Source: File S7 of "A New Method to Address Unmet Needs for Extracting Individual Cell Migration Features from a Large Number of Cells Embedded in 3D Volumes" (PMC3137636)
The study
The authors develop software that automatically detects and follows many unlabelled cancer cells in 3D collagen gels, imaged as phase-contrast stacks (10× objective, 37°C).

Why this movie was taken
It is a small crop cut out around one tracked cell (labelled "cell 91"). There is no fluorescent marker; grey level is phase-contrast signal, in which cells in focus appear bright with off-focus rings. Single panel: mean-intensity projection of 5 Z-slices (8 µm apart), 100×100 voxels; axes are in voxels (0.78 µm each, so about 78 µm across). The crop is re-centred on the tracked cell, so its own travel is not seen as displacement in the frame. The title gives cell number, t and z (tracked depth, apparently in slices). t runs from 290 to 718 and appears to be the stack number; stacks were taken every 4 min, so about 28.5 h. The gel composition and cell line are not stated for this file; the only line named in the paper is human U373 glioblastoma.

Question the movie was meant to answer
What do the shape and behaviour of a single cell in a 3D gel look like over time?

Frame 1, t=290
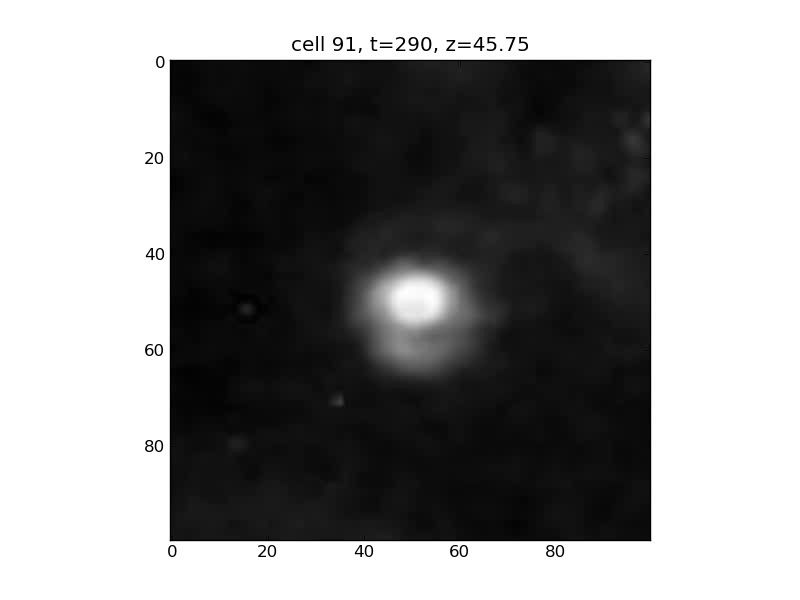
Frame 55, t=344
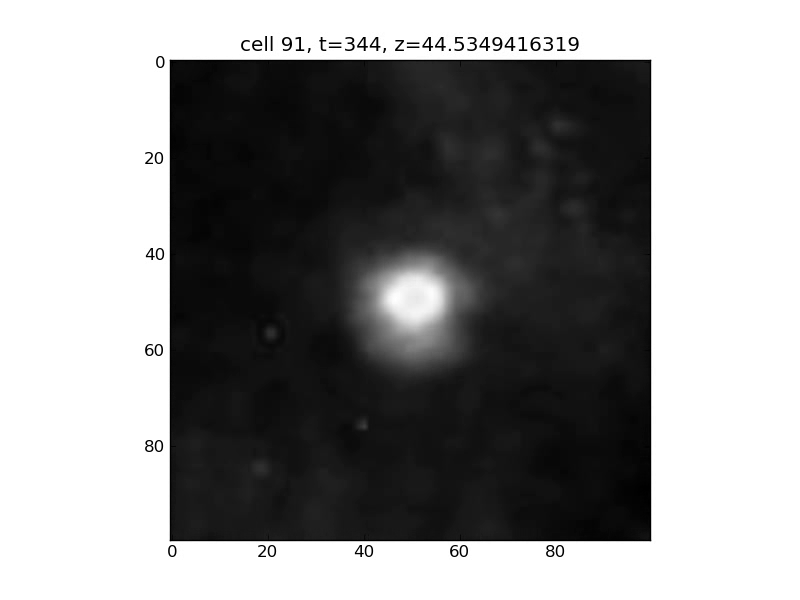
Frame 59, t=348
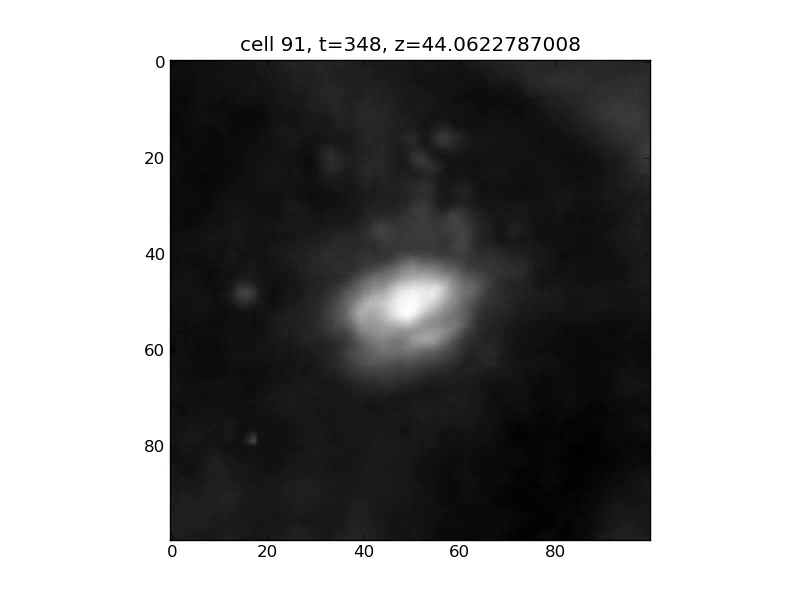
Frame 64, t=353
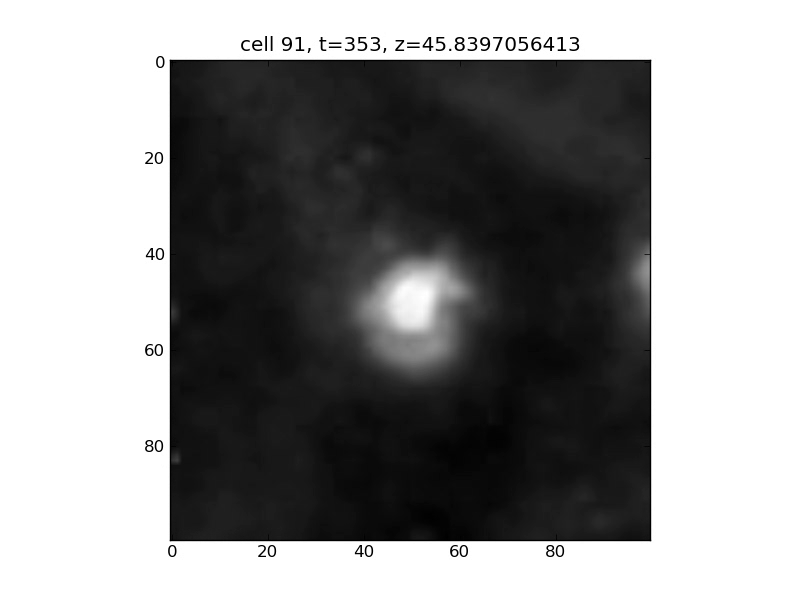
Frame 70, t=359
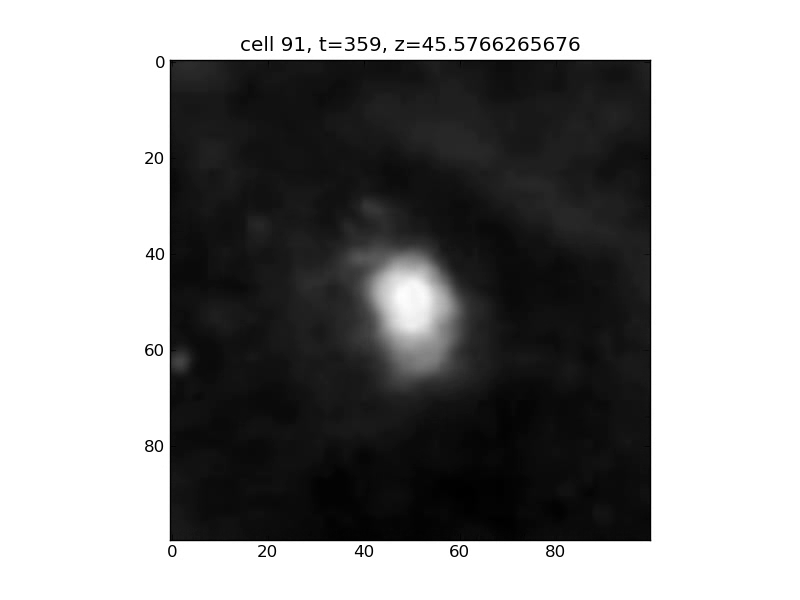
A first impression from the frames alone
The flecks the cell keeps returning to seem to exist before its first recorded visit, and its only sustained run takes it to them. Seen: faint mottling lies on the future run side at t=290. A distinct fleck cluster is about 35-40 µm from the cell at t=344, slides closer through t=348-359, and is at or under the cell by about t=361-363. One fleck beside the cell at t=363-387 keeps a nearly fixed offset from the blurred gel spot. That offset also roughly predicts one fleck at t=442-449 (my reading from the contact sheets, within a few voxels). Inference: at least some flecks are not remnants torn off at t=425-431, as Note 12 suggested. They may be debris, matrix heterogeneity, or a trail left by this or another cell before t=290. The cell approached in two legs at right angles and then stayed near the cluster for most of the remaining day. Known: cells can respond to membrane trails, migrasome-like deposits and remodelled matrix. Attraction is only a guess, since chance arrival followed by trapping looks the same.

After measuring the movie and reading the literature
Specks were there before the cell reached them
In one film of one cancer cell in a gel, the cell's single long move, about 45 micrometres, ended in a patch of small bright specks that were already there at least 3.5 hours earlier, but nothing shows the specks drew it there, and most specks seen around it later could not be matched to the originals.

This is one cell, one film and one arrival. The tests that would show attraction (many cells against random positions, earlier stacks, labels) cannot be run on these crops.

The first reader saw faint flecks in the collagen that seemed to precede the cell's arrival. The crop follows the cell, so I rebuilt the gel's own coordinates. Sharp dots that keep fixed mutual spacing behave as camera dust and were masked; the remaining gel texture was registered frame to frame with the cell hidden, and drift against the dust came out mostly smooth.

In that map the flecks are real. Six keep their places to within about 1 µm while the cell moves past, and in frames 50-56 seven of eight bright spots in the mapped area belong to this one patch. They are older than the run: their pattern is already in the first frame, t=290, at correlation 0.74 against a best of 0.40 at other positions. Six of eleven early frames tested give no clear match, only partly explained by focus. The early flecks still cannot be remnants shed at t=425-431.

The run is real too. The cell covered 46 µm net in 72 minutes, turned by 91 degrees, and came within 8 µm of the patch centre by t=365. No 72-minute stretch starting well outside the run exceeds 26 µm.

The rest is weaker. The first leg aimed 25 degrees away from the patch and went past it before the turn. The cell was about as confined before the run (rms 6.3 µm) as after it (5.3 µm), so a long stay needs no special trap. Against that, it rested about 11 µm from the patch centre and became quieter in the last hours (2.1 µm), as retention would predict. 'Keeps returning' is not what happened: it arrived once and remained. In five of five windows from t=439 on, the early pattern is not recovered above chance, although the same test recovers it at t=383-393. That test also missed the blurred frames 1-12 average, so this is absence of proof of identity rather than proof of difference. One late spot has no early counterpart.

A bright blob was exposed at t=346 beside the site the cell had just left. Sites where cells sit may simply carry refractile bodies. A neighbour's process is another possible trigger. S5 and S6 show no comparable event in sampled frames.

The paper offers this film only as an example of morphology. Attraction to footprints and vesicle-rich trails is established elsewhere with controls. My reading, about 70% likely, is an ordinary excursion into an older debris patch; cause and fleck identity remain untested.

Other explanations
1. The flecks, or matrix altered by whoever left them, attracted or retained the cell. About 15%. For: arrival near the cluster, long stay, the turn near it, quieter late motion. Against: initial aim off by 25 degrees, overshoot, similar confinement before the run, early pattern not recoverable later. Untested: n=1.
2. The patch is the cell's own earlier territory and this was a return. About 10% (overlaps with 1). For: a bright blob was exposed at the place it had just left at t=346, so occupied sites can bear refractile bodies. Against: no stacks before t=290; the blob may equally have been there already. Untested.
3. Contact with a neighbour triggered the run. About 10%. For: a thin process comes close to the cell around t=316-320, another appears at lower right around t=340-347, and a bright body lies at the right edge at t=351-354. Against: the cell did not run after the closest approach, and the link is by eye.
4. All flecks were shed at t=425-431 (Note 12). Rejected for the early cluster (NCC 0.74 at t=290). Still open for those seen after t=439, such as (160,20).
5. Imaging artefact (dust, compression, halo rings). Under 3%. Dust moves with the camera, not the gel; the flecks keep a constellation in gel coordinates while the cell moves past.
Percentages for 1-3 overlap with each other.

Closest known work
Nearest paper opened: PMC8257581 (passages read). MDCK cells on 1D/2D micropatterns leave long-lived footprints and are effectively attracted to visited areas. Same: the idea of confinement to marked territory. Differs: 2D, many cells, conditioned-substrate control; here one cell in 3D with no record of an earlier visit.
PMC9091308 (passages read): breast cancer cells leave hyaluronan- and vesicle-rich trails that other cells follow. Same: tumour cells and extracellular bodies left behind. Differs: labelled trails, statistics and hyaluronidase test.
PMC7190671 (not opened; title and abstract opening): exosome reporter showing secreted exosomes in 3D culture and pathfinding by migrating cells. Closest to the attraction idea; here the flecks are unlabelled.
PMC11473597 and PMC9786993 (not opened; abstracts): migrasomes on retraction fibres; a candidate identity only.
PMC3137636 (source, read in part): no mention found.
Left as new: only the single registered sequence, an old fleck patch and one arrival, in 3D collagen. No new mechanism.

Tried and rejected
First dust tracker gave impossible correlation scores in saturated areas and was replaced. A continuity dust track had gaps and wrong jumps, so the gel map rests on texture registration, with dust only as a check. Testing late windows for the early constellation failed to match; a common shift of about -8 hv would align two late spots, (139,32) and (180,33), with early ones, but the score there is not above chance, so I do not claim it. In S6, protrusions and beads near the cell looked like flecks at first but were mobile cell processes. No chance-arrival statistic was possible from one event.

